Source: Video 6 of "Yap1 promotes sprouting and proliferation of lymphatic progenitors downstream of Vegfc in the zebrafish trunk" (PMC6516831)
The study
The authors use zebrafish mutants, reporter lines, cell transplantation and live imaging to test what Yap1, a transcriptional co-factor controlled by the Hippo pathway, does while lymphatic vessels form in the embryonic trunk.

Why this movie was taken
It is one of three time-lapses (a sibling and two mutants) made to compare endothelial cell behaviour. This is "mutant 2", a maternal-zygotic yap1 mw48 mutant, lacking both maternal and zygotic Yap1. The live embryo is anaesthetised, mounted laterally in agarose and filmed by confocal microscopy from 32 to 65 hours post fertilisation. Green: endothelial nuclei (fli1a:nEGFP). Red: venous and lymphatic endothelium (lyve1b:DsRed), a marker first becoming detectable around these stages. Single panel, maximum projection. Labels: DA, dorsal aorta; PCV, posterior cardinal vein. The printed clock runs from 00:00 to 32:48 (read as h:min), about 20 min per distinct frame (estimated). Scale bar 25 µm.

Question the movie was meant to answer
How do endothelial cells and vessels arising from the posterior cardinal vein behave over time in an embryo without Yap1?

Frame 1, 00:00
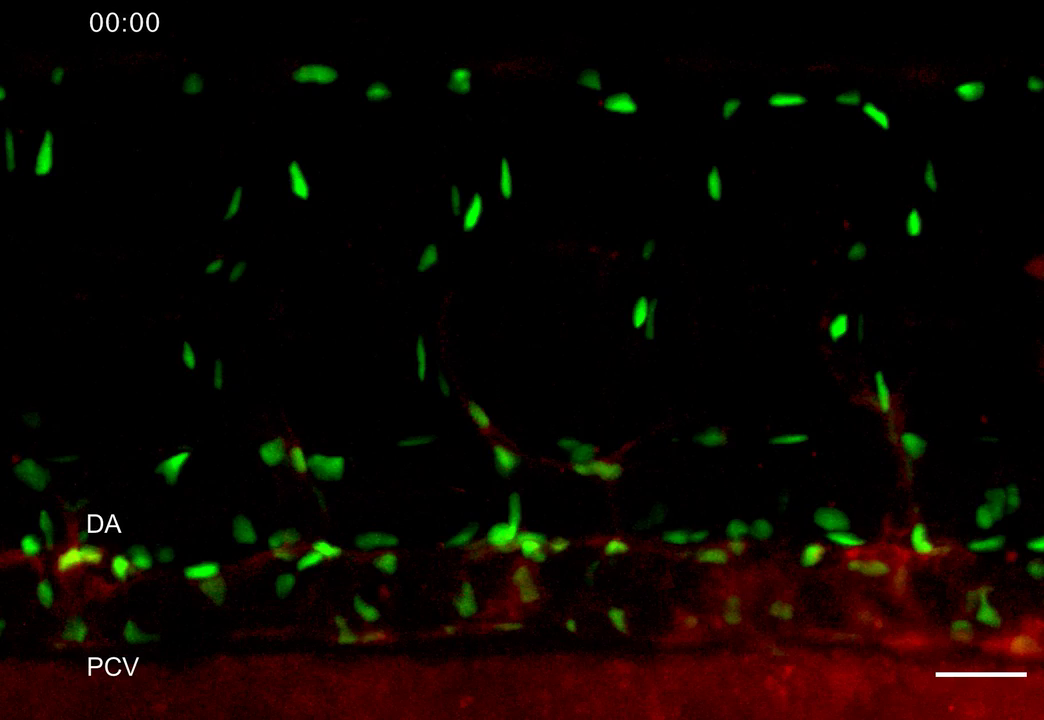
The movie follows the trunk vessels of a zebrafish embryo as secondary sprouting from the vein is getting under way. Endothelial nuclei (fli1a:nEGFP) outline the primary circuit: the dorsal aorta, the cardinal vein beneath it, the intersegmental vessels climbing between somites, and the dorsal longitudinal vessel joining them at the top. In wild-type embryos, Vegfc signalling through Flt4 then drives a second round of sprouting from the vein. Some sprouts connect to intersegmental arteries and turn them into veins. Others send Prox1-expressing cells to the horizontal myoseptum as parachordal lymphangioblasts, which later migrate along arteries to build the thoracic duct and other trunk lymphatics. The experiment asks which of these steps need Yap1.

At the start, this mutant has already laid down its primary vessels, so neither maternal nor zygotic Yap1 is needed for that basic pattern. The vein expresses lyve1b:DsRed unevenly, strongest in patches along its wall (the glow below it is probably yolk autofluorescence). Several lyve1b-positive sprouts have left its dorsal side and passed the aorta, the most prominent extending up beside intersegmental nuclei with a short side branch. Venous sprouting can therefore begin without Yap1; whether these cells become vein or lymphatic cannot yet be told.

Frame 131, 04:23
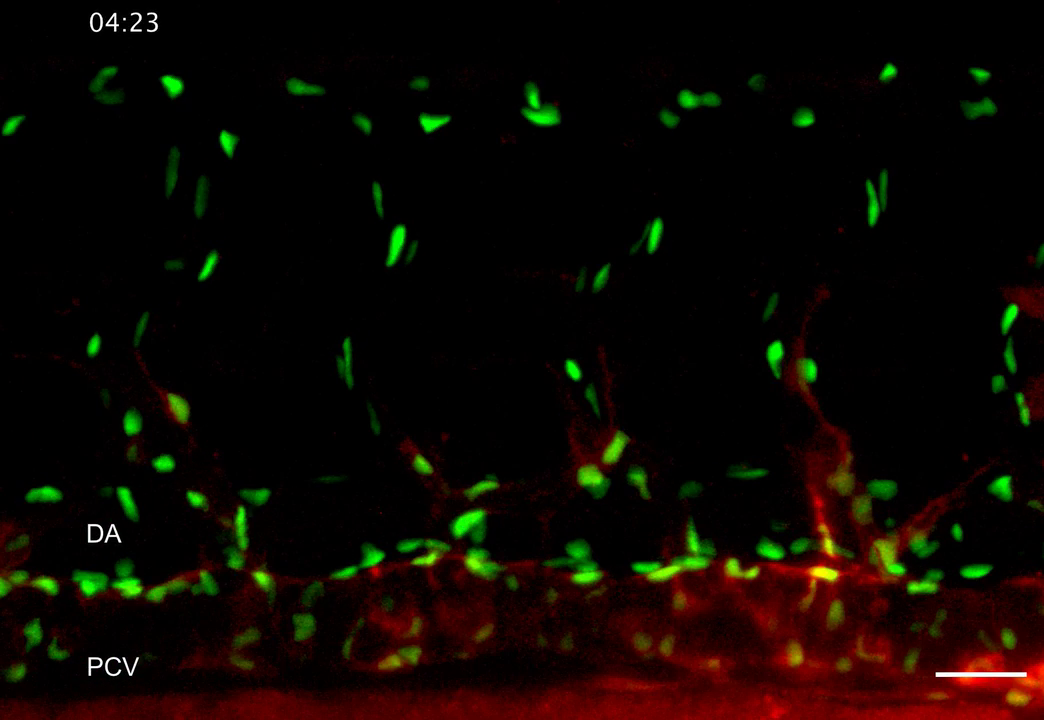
Without Yap1, secondary sprouts keep growing out of the vein and their cells climb along the intersegmental vessels. The mid-trunk sprout turns from a side-branching cell above the vein into a small group of lyve1b-positive cells, gained by division or by recruitment. It rises along the nearest intersegmental vessel, sending fine processes ahead on either side of that vessel's nuclei. Its direct strand to the vein fades from view, though a faint strand still links it to the neighbouring sprout. Further along, the prominent sprout keeps a broad base in the vein, fills with more lyve1b:DsRed and extends dorsally. Beside it a second, oblique sprout has grown out since about 03:00.

Vegfc–Flt4 signalling probably still drives this early outgrowth. The broad, vein-anchored sprout may be turning its intersegmental vessel venous, while the mid-trunk group, with no visible strand to the vein, could be heading for the myoseptum. Neither fate is settled: contact with the vessel does not prove a shared lumen, and stronger DsRed may partly reflect slow accumulation of the protein.

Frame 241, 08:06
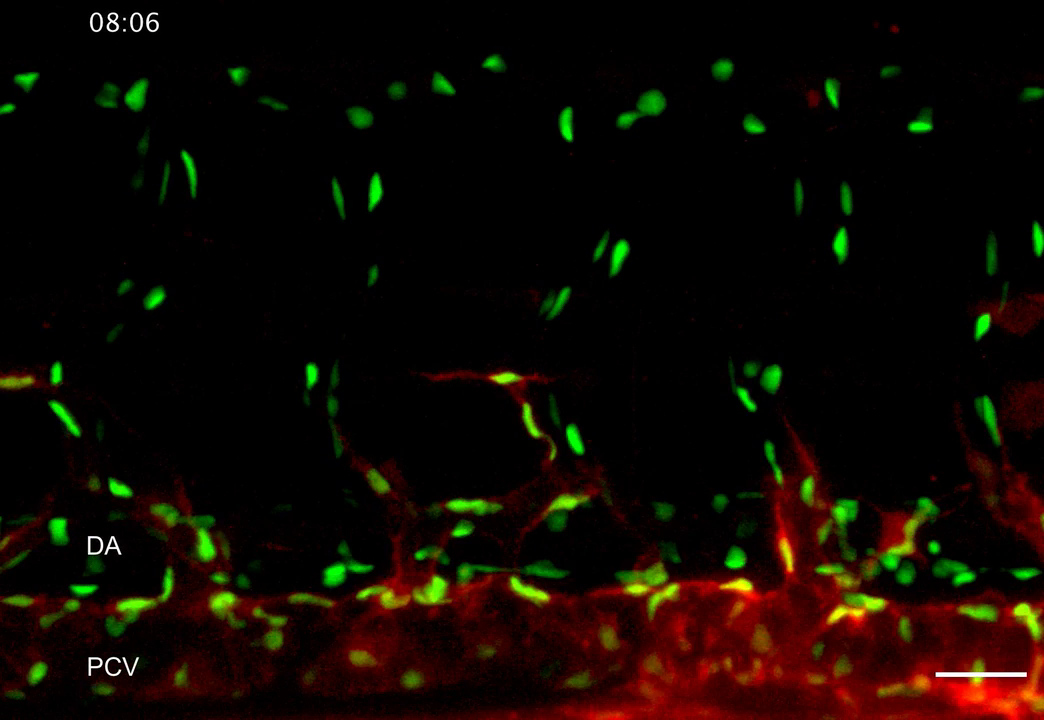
Without Yap1, venous-derived cells still divide on the way up, reach the horizontal myoseptum and behave like parachordal lymphangioblasts. The upper mid-trunk cell has one compact nucleus at 05:24; at 05:45 its nuclear EGFP is spread through the stretched cell, as expected when the envelope breaks down in mitosis, and by 06:05 two nuclei lie in file. The leading and trailing cells are therefore most likely sisters. By 06:45 the leading one has turned at myoseptal level, and it now extends lyve1b-positive processes both ways along the body axis. Toward one end of the field, a cell that had been climbing an intersegmental vessel flattens along the same level by about 07:26. In other work chemokines such as Cxcl12a pattern these vessels, so cue sensing probably survives here. The trailing cell remains linked, through a strand above the aorta, to the vein.

An intersegmental cell beside the vein-anchored sprout probably divides too: its nucleus swells and dims at 07:06, two smaller ones follow by 07:26, and the lower one starts sliding toward the vein. The sprout keeps its broad base, but its dorsal process shortens after 07:26. Retraction is likely, and a venous connection remains unproven.

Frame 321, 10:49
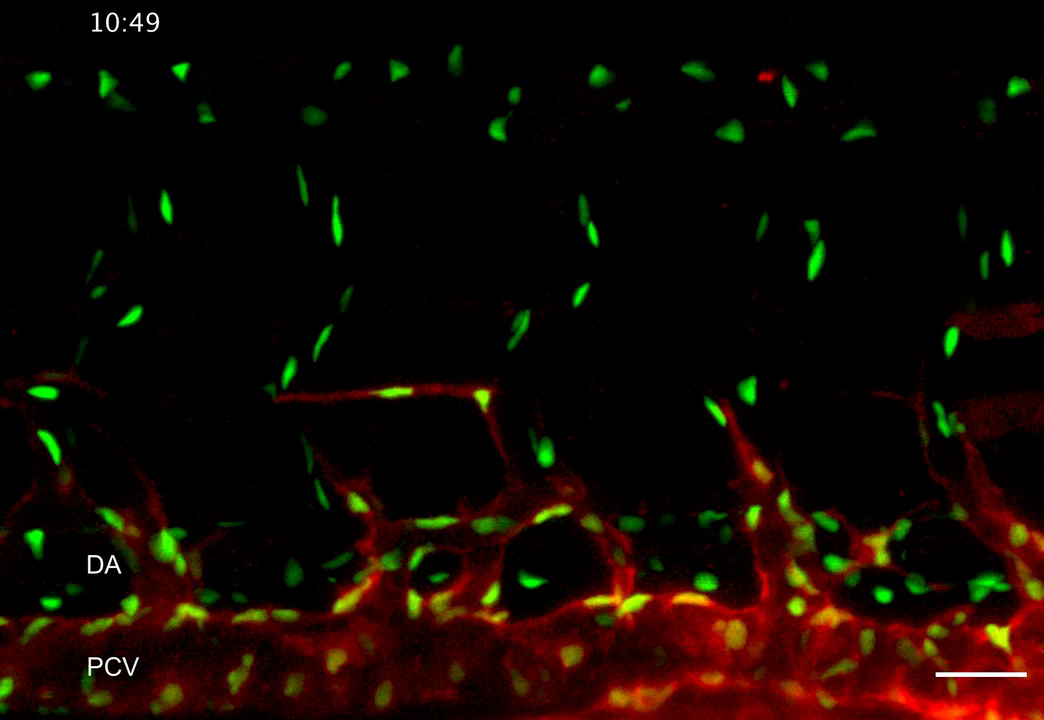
Without Yap1, parachordal cells still migrate along the horizontal myoseptum. The mid-trunk leading cell now favours one direction: its process toward the neighbouring intersegmental vessel lengthens, reaching the level of that vessel's nuclei by about 09:28, while the opposite process shrinks. Its nucleus follows by roughly 22 µm, mostly after 09:08, and its probable sister climbs into the corner behind it. This looks like tip-led migration, with the artery perhaps offering chemokine cues or contact, though contact is unproven in projection.

The same cells regain a direct link to the vein. A faint process reaching down from the strand above the aorta meets cells rising from the venous wall, forming a column by about 09:28 that then thickens. Its paired bright edges could be a lumen or two adjacent strands.

The vein-anchored sprout's shortening was temporary: its tip stays blunt until about 09:28, then re-extends to the intersegmental nuclei as labelled cells advance behind it. This keeps a venous connection possible, but flow is not visible.

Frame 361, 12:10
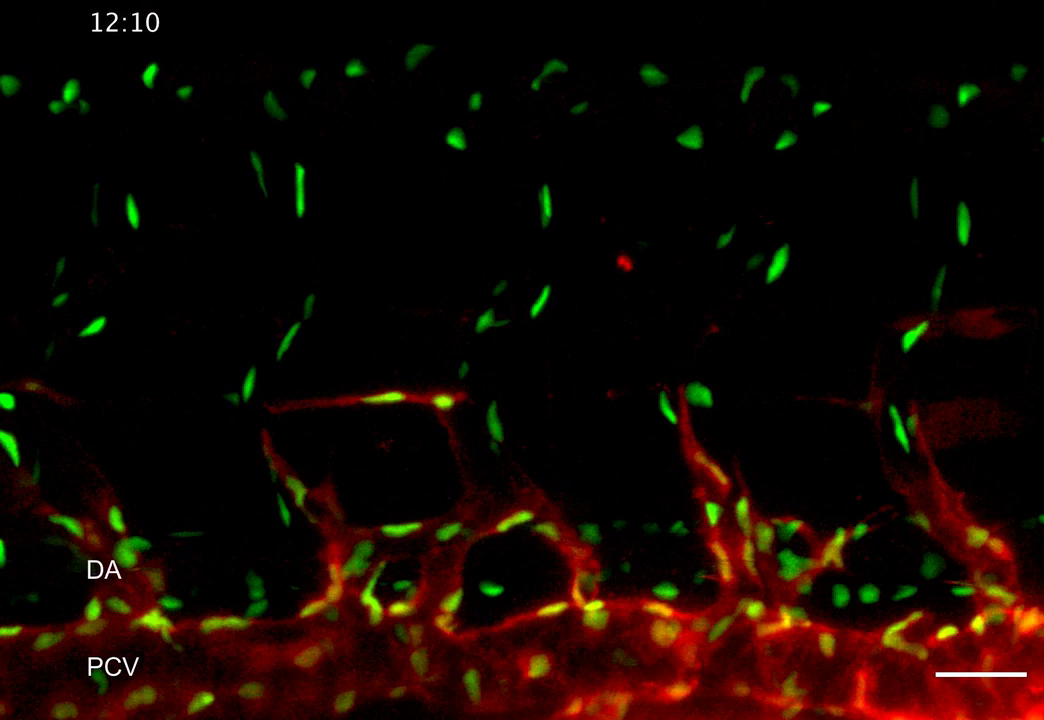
Without Yap1, progress along the myoseptum is not steady. The mid-trunk leading cell turns back after 10:49: its process shortens away from the neighbouring intersegmental nuclei by about 11:29, and its nucleus slides toward its sister with hardly a stop, the distance between the two falling from about 24 to 16 µm by 12:10. Such slow reversal could reflect weak guidance or adhesion, or ordinary probing; one cell cannot show a Yap1 defect. At the far vessel, a faint lyve1b-positive process at the same level lengthens slightly.

Venous cells keep advancing elsewhere. From the neighbouring column, a cell climbs toward the intersegmental vessel near the retracted tip, with its process reaching ahead along it.

The vein-anchored sprout remodels: by 12:10 its broad base has resolved into two slender columns separated by a gap, while several nuclei elongate and the tip narrows beside the intersegmental nuclei. The cells may be separating into distinct strands, or a lumen may have collapsed or reshaped; without a flow signal, venous connection remains unproven.

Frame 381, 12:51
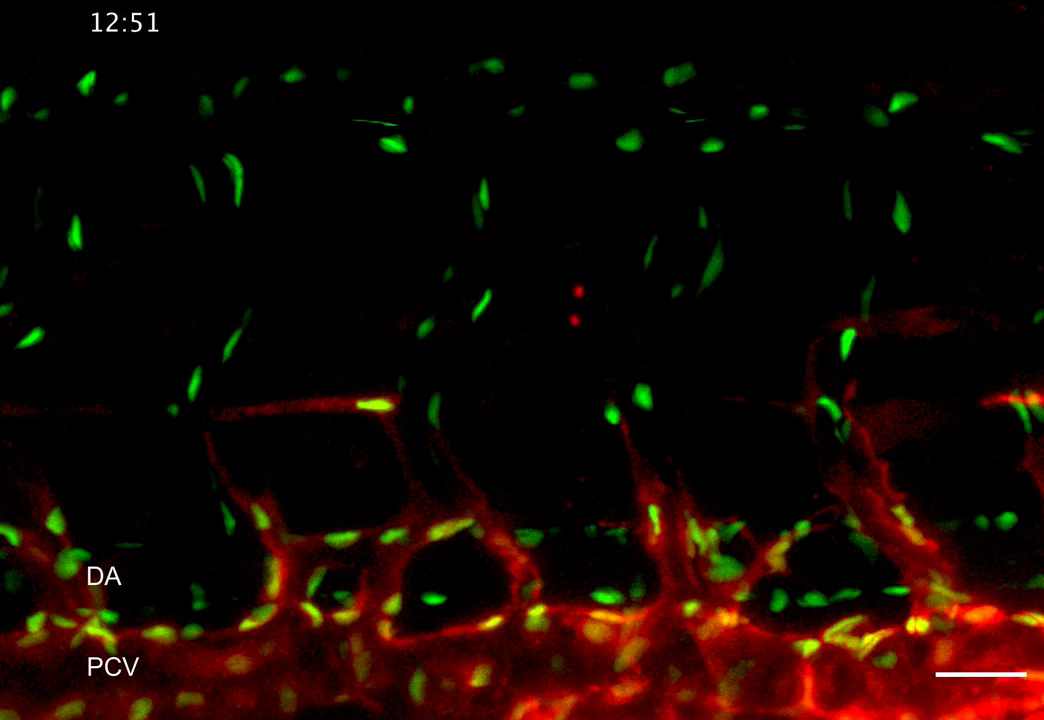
Without Yap1, venous-derived cells keep probing forward, but their nuclei do not always follow. At the myoseptum, the mid-trunk leading cell holds its process near the neighbouring intersegmental vessel while its nucleus slides back until it overlaps or abuts the trailing nucleus; two cells stacked in projection are likelier than loss of one. The cell climbing below shows the same pattern, its nucleus slipping several micrometres ventrally while its tip stays in place. Protrusion and nuclear movement can therefore be uncoupled here, which may be ordinary pausing.

Elsewhere, a faint parachordal process extends roughly 25 µm along the myoseptum toward the mid-trunk cell, and the neighbouring sprout sends a slender process toward its own intersegmental nuclei. At the far vessel, nuclei within the vein-rooted column elongate and shift dorsally as its tip advances. Field drift also brings another lyve1b-positive cell into view at myoseptal level.

The vein-anchored sprout's two-column separation was temporary: by 12:51 its base is broad again, consistent with reversible reshaping rather than stable strand separation.

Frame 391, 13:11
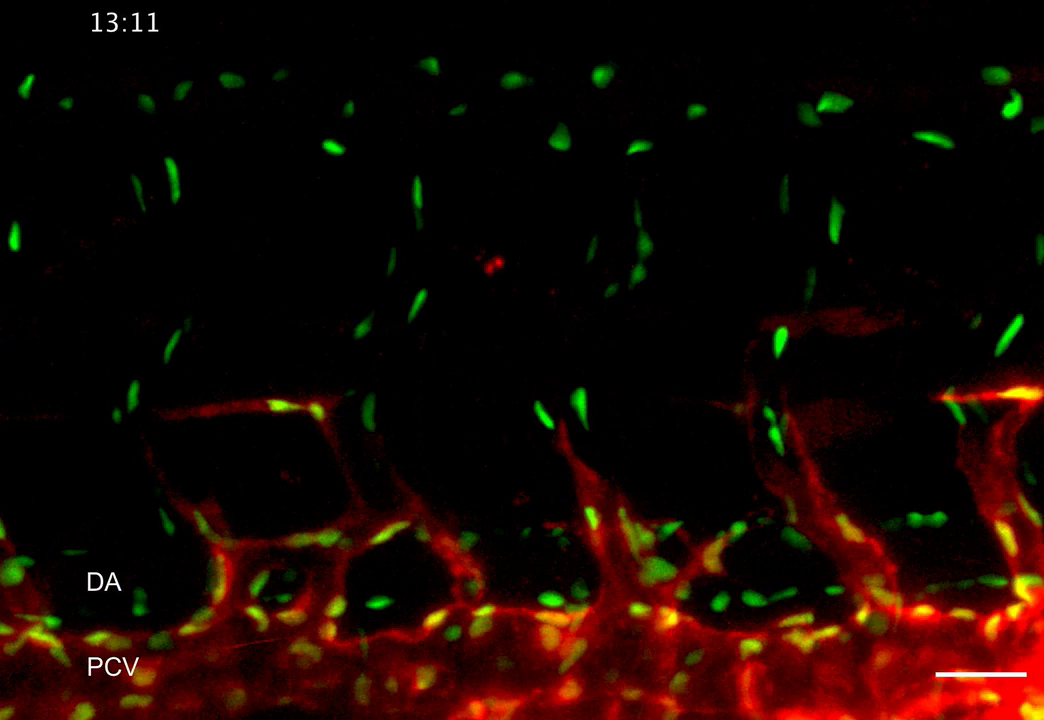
Without Yap1, the mid-trunk parachordal pair resumes its step along the myoseptum, so the backward slide was a pause rather than a failed migration. Two nuclei now separate where they had appeared merged: the leading one lies some 8 µm farther toward the neighbouring intersegmental vessel, while the other stays at the corner. That favours the earlier reading of two stacked cells, although a division cannot be wholly excluded. The leading process barely changes reach, so here the nucleus catches up with an already extended front, probably through actomyosin contraction.

Nearer the vein, the oblique sprout's thin looped process toward the far column breaks into faint fragments, probably a short-lived probe withdrawing. The far column and the vein-anchored sprout hold their broad shapes.

Field drift reveals more of the next myoseptal cell: a wide lyve1b-positive column runs beneath it to the vein, suggesting that another parachordal cell can reach this level while apparently still venous-linked.

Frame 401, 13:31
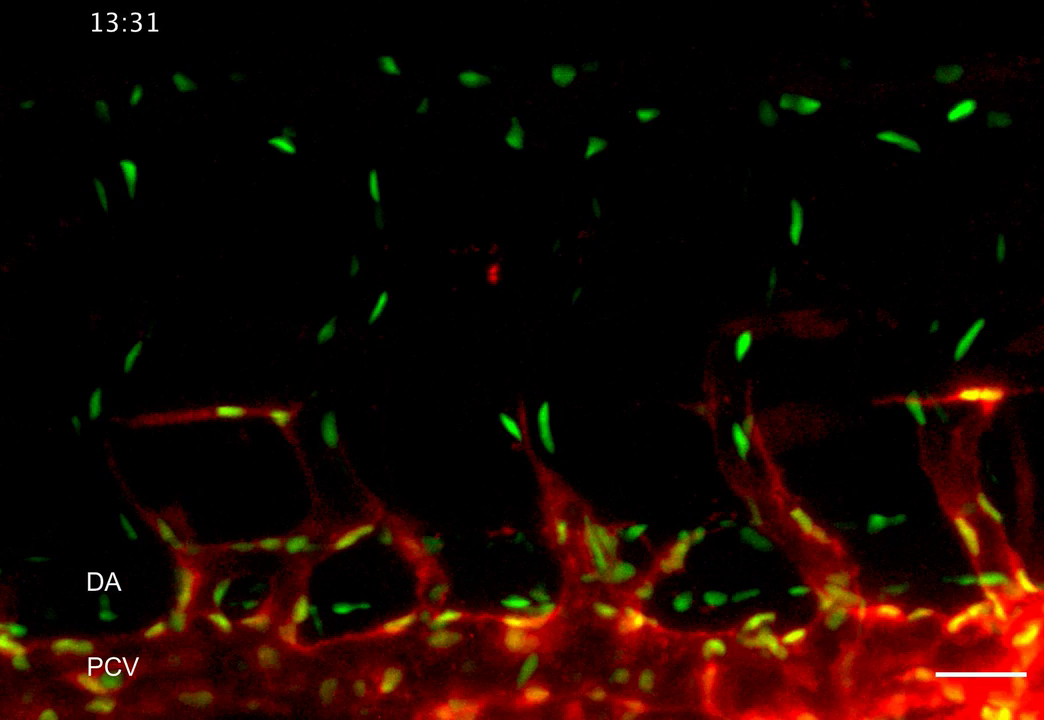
Without Yap1, parachordal cells at different segments extend and withdraw independently. After allowing for field drift, the strongly lyve1b-positive cell above the next wide column lengthens its myoseptal process by about 5 µm, passing the neighbouring intersegmental nuclei. A fainter process now appears on its opposite side, and its bright nuclear signal looks like two abutting nuclei, so this may be a pair of cells. The faint process from the far vessel shrinks to roughly half its length, so its earlier extension looks like a probe that failed to stabilise, although dim signal may exaggerate the loss.

The mid-trunk leading nucleus advances another 3–4 µm while its tip holds, strengthening the catch-up reading.

The vein-anchored sprout sends a thin process between its two intersegmental nuclei, while those nuclei shift ventrally by a few micrometres. Venous and intersegmental cells therefore increasingly overlap, perhaps before joining, but a shared lumen remains unproven.

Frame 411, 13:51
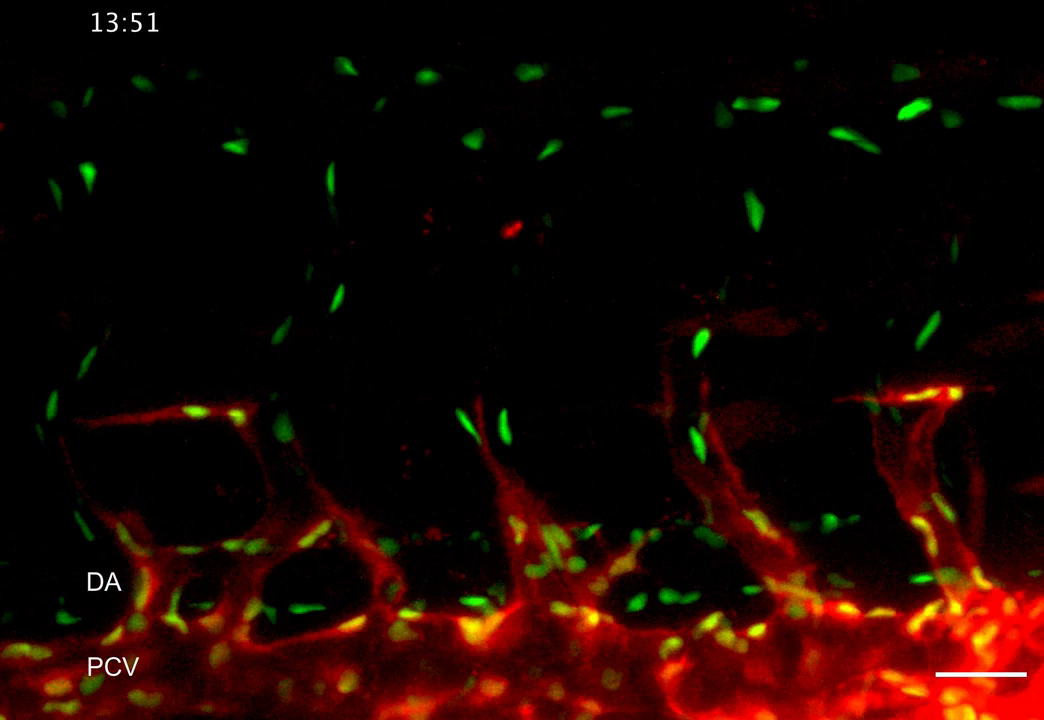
Without Yap1, the next parachordal pair begins to spread along the myoseptum. Its two abutting nuclei are now distinct: one stretches along the body axis toward the neighbouring intersegmental nuclei, while a rounder one stays at the corner. Allowing for drift, they have moved apart by only a few micrometres and the leading tip gains no ground. This supports the two-cell reading, but whether they are recent sisters or independently recruited cells is unknown. The stretched leading nucleus probably reflects tension toward an anchored front.

A brighter strand descends from the corner over the wide column, whose other edge reaches the intersegmental nuclei. The earlier single column may therefore combine a parachordal cell's tail with a venous–intersegmental connection, though projection cannot separate them.

The mid-trunk pair stalls, its leading nucleus no farther forward and perhaps slightly back. At the vein-anchored sprout, some basal nuclei look rounder and more clustered, suggesting local rearrangement, while its thin process stays between the intersegmental nuclei without advancing.

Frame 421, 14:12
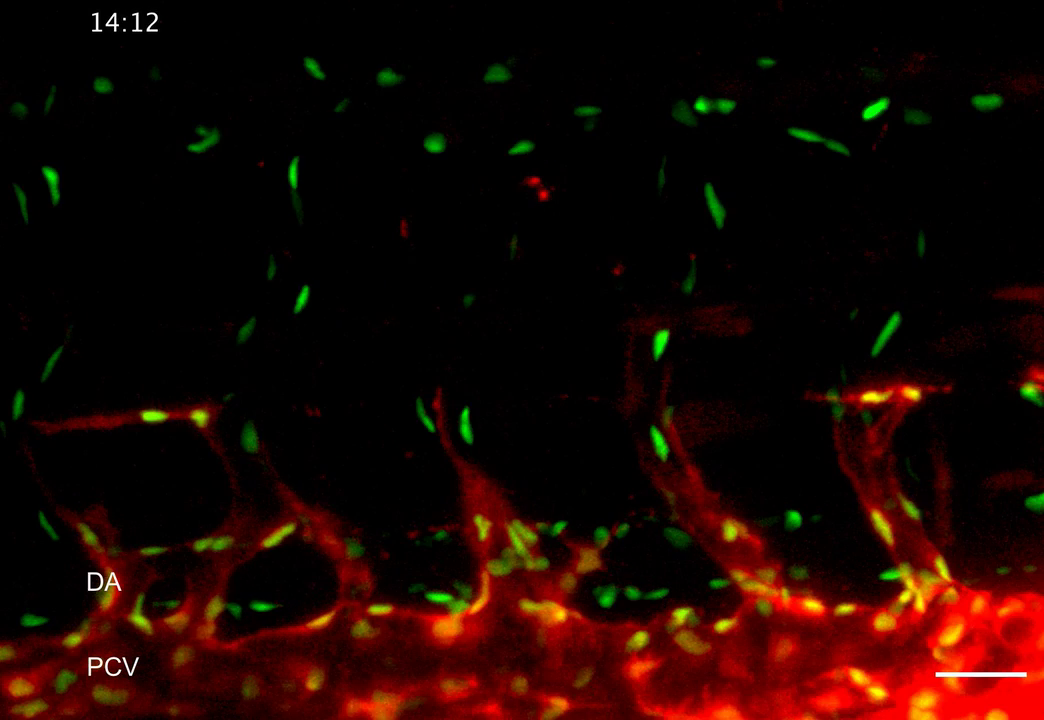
Without Yap1, both parachordal pairs keep edging along the myoseptum, in small and uneven steps. Allowing for drift, the mid-trunk leading nucleus recovers about 2 µm, and its process thickens and reaches slightly closer to the neighbouring intersegmental nuclei, so the last stall was another pause. In the next pair, the leading nucleus shortens from its stretched form and a clear gap opens behind it, while the faint leading tip draws back a few micrometres. A partly released front would ease tension on the nucleus, though dim tip signal may exaggerate the retraction.

Below that pair, the strand at the corner now forks as it enters the wide column, supporting the idea that parachordal tails overlie a venous–intersegmental connection. In the adjacent column, an elongated nucleus becomes compact and shifts a few micrometres back toward the vein; this could be cell rearrangement or pre-mitotic rounding, but no division is visible.

The vein-anchored sprout keeps its thin process between the intersegmental nuclei, with little net advance.

